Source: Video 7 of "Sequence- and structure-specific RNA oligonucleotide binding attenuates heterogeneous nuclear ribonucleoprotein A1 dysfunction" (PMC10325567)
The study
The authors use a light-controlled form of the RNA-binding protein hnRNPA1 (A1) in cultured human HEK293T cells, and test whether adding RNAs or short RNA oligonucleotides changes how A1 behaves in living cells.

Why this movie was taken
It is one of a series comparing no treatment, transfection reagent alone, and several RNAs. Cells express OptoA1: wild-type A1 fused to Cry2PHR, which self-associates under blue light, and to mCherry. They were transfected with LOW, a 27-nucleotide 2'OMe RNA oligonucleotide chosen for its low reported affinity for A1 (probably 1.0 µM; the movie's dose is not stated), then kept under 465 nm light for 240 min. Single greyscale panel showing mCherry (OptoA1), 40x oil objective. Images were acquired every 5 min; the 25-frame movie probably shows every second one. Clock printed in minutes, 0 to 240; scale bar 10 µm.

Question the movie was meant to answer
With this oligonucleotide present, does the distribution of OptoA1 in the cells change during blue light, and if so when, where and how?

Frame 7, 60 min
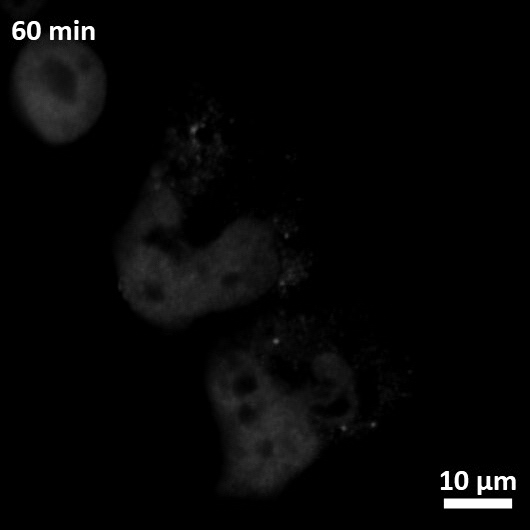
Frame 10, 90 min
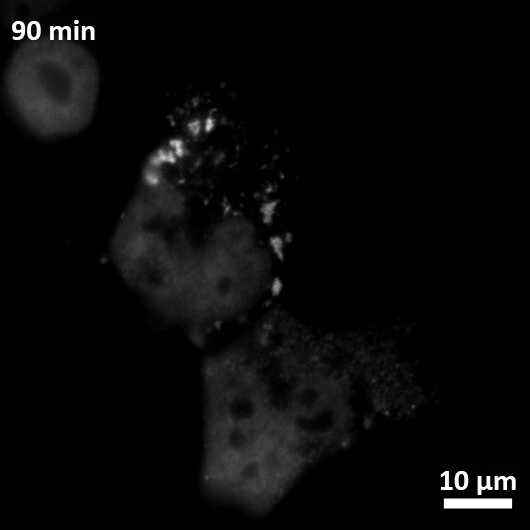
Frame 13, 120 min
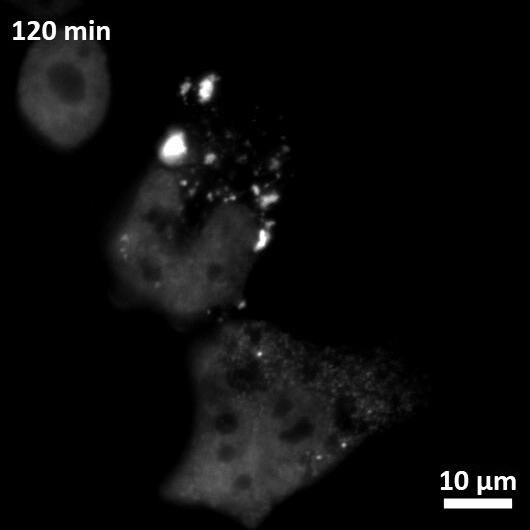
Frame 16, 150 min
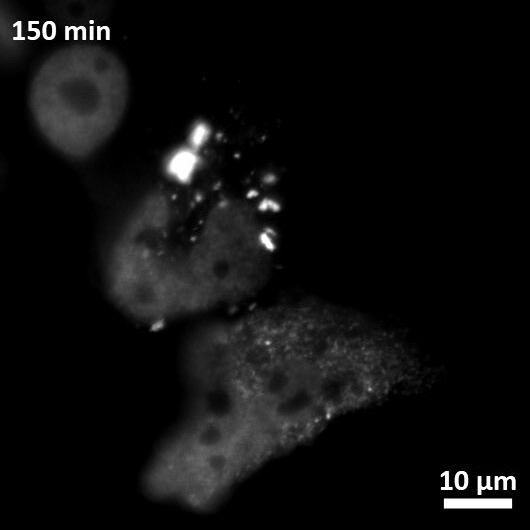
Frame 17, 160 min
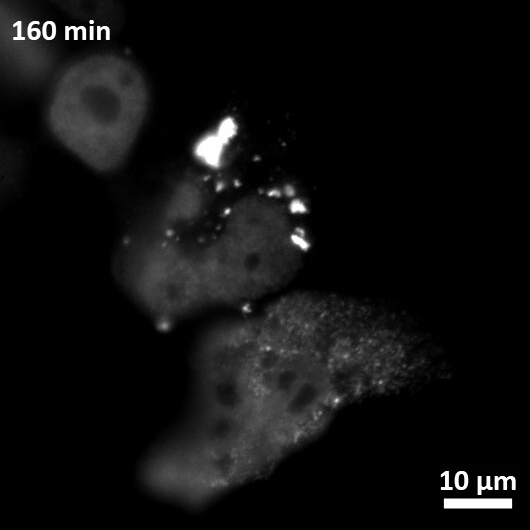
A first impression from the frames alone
Neighbouring cells follow two separate clustering paths: coarsening into a few clumps or arrest as fine granules. Seen: both cells start with fine cytoplasmic granules at 50-60 min and have similarly dim nuclei. From 80 min the upper cell coarsens into jagged clumps, its fine granules thin out, and the cytoplasm between clumps goes nearly dark. The lower cell keeps hundreds of fine granules in a haze for about 3 h; they brighten and multiply but form no large mass. Established: A1 clustering depends on concentration and on bound RNA. Inference: the lower cell is probably not just delayed, since the upper cell went from granules to a compact mass in about 50 min. Its granules may be capped by RNA or held on cytoskeleton or ER, perhaps because it took up more oligonucleotide. The fine state resembles what the summary describes for MAX-treated cells, so cell-to-cell uptake could imitate an affinity effect.

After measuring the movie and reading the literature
Neighbouring cells clump light-driven hnRNPA1 differently
Under the same light and oligonucleotide, one cell gathered its fine hnRNPA1 grains into a few large clumps within about an hour while its one tracked neighbour kept fine grains for three hours; whether the neighbour was stopped or only late cannot be told from these movies.

What caused the difference cannot be tested here: there is no label for oligonucleotide, stress or cytoskeleton, and only two cells are tracked. What is seen is clear. Light-clustered hnRNPA1 appears as fine cytoplasmic granules in both cells at 50-60 min. In the upper cell mean cluster area then rises from 0.42 to 1.47 µm2 by 80 min and 2.2 by 120; objects fall from 78 to 24 and one clump holds about 40% of clustered signal. The lower cell keeps 60-87 resolved objects, with weighted size 2-3 µm2 to 180 min, creeping to about 4-6 later. The gap between the upper cell's clumps was already dark at 60 min and brightens; background is clipped, so depletion cannot be read.

Are these two separate paths? Of four clearly fine cells or pairs followed, three (LOW lower, MED left, MAX top) stayed fine to 240 min. One, the upper-right pair in Video 6, stayed fine to about 160 min and then clumped in about 30 min. That one case shows that fast coarsening can follow a delay, which undoes the first reader's argument against delay. It does not show that the LOW lower cell was merely late: the pair's fine stage was shorter, and no cell was seen to switch after three hours.

Is oligonucleotide uptake responsible? Coarse cells beside fine or hazy ones occur in both no-RNA movies, so some variation needs no oligonucleotide. Against my reading, all three persistent dense-granule cells are in oligonucleotide movies, and the fine control cells are weaker: a haze in Video 1, sparse puncta in Video 2 that coarsened as the cell rounded up. An oligonucleotide effect remains open. Expression alone is unlikely: signal per area is similar in the two cells, though cytoplasmic concentration is not measurable. I put cell state, timing included, at about 50%.

The source paper shows this field in Fig 4C without remark in the text read. Fig 5A labels cells 'few, large' or 'abundant, small', with both labels in its LOW panel, while the plots give averages. Live scoring counts any cell with two clusters. By eye, the 120 and 240 min panels of Fig 4C look exchanged. Figs 6-7 and Supplementary Figs S13 and S16 were not opened.

The nearest outside result is FUS: granules persist for hours in some cells and merge in others, with stress promoting merging (PMC4159159). What remains new is the per-cell timing in OptoA1. Many cells, longer light, a stress reporter and labelled oligonucleotide would decide between delay and arrest.

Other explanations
1. Unequal uptake or effect of LOW (first reader), about 20%. For: 3 of 3 persistent dense-granule cells are in oligonucleotide movies (MAX, MED, LOW), 0 in 2 no-RNA movies. Against: mixed fields also occur in 2 of 2 no-RNA movies; the paper reports DIG-tagged MAX taken up 'ubiquitously' (text only), which is not a per-cell dose and not LOW. Untested.
2. An arrested, RNA-capped or cytoskeleton/ER-held granule class whatever the dose, about 20%. For: 3 of 4 fine cells or pairs never switched. Against: LOW lower creeps coarser after 190 min; 1 of 4 escaped. No tethering marker. Untested.
3. Lower expression in the fine cell alone, about 5%. Against: signal per area similar at 60, 120 and 240 min. Cytoplasmic concentration untested (clipped background, unknown thickness).
4. Optics or shape (flat lamella, clipping), about 5%: can exaggerate visibility of granules but does not make clumps of over 10 µm2 in one cell only.

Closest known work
Nearest outside the source: PMC4159159 (passages opened). GFP-FUS mutants form fine granules that persist several hours without clustering in some cells and merge in others to large aggregates, sometimes one or two per cell; arsenite triggers rapid clustering; granule-only cells have unstressed p-eIF2alpha. Same: two-stage, cell-dependent behaviour. Differs: FUS, no Cry2 or light.
PMC10325567 (source, opened): both morphologies pictured side by side under LOW; no per-cell time course or discussion of the mixture found.
PMC7998649 (passages opened): same OptoA1 system; mutations change cluster size and number separately; averages per cell only in what was returned.
PMC6642089 (abstract only): RNA sets size of artificial condensates.
Left as new: only the per-cell time courses in OptoA1, i.e. two neighbours diverging and one delayed switch in Video 6.

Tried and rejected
Hand-placed nuclear patches for expression: several fell off the nucleus, not used. First cross-movie run returned nothing; repeated with a faster filter. Boxes for Video 6 left and Video 1 lower-left are loose (neighbours or nuclear texture; Video 1 before 100 min is not that cell). Their weighted areas run up to 9.5 µm2 in Video 6 left (70 min) and 8.5 in Video 1 lower-left (240 min), which goes against calling them fine; the Video 1 rise may be real late coarsening. For these two I rely on the images. Video 5 top also reaches 8.6 once (180 min) before falling to 2.7-5.1. Darkness between clumps as depletion: rejected, clipped background. Bimodality: too few cells. Folder other4 (Video 4) was on disk, but my five openings were used, so it was not read.

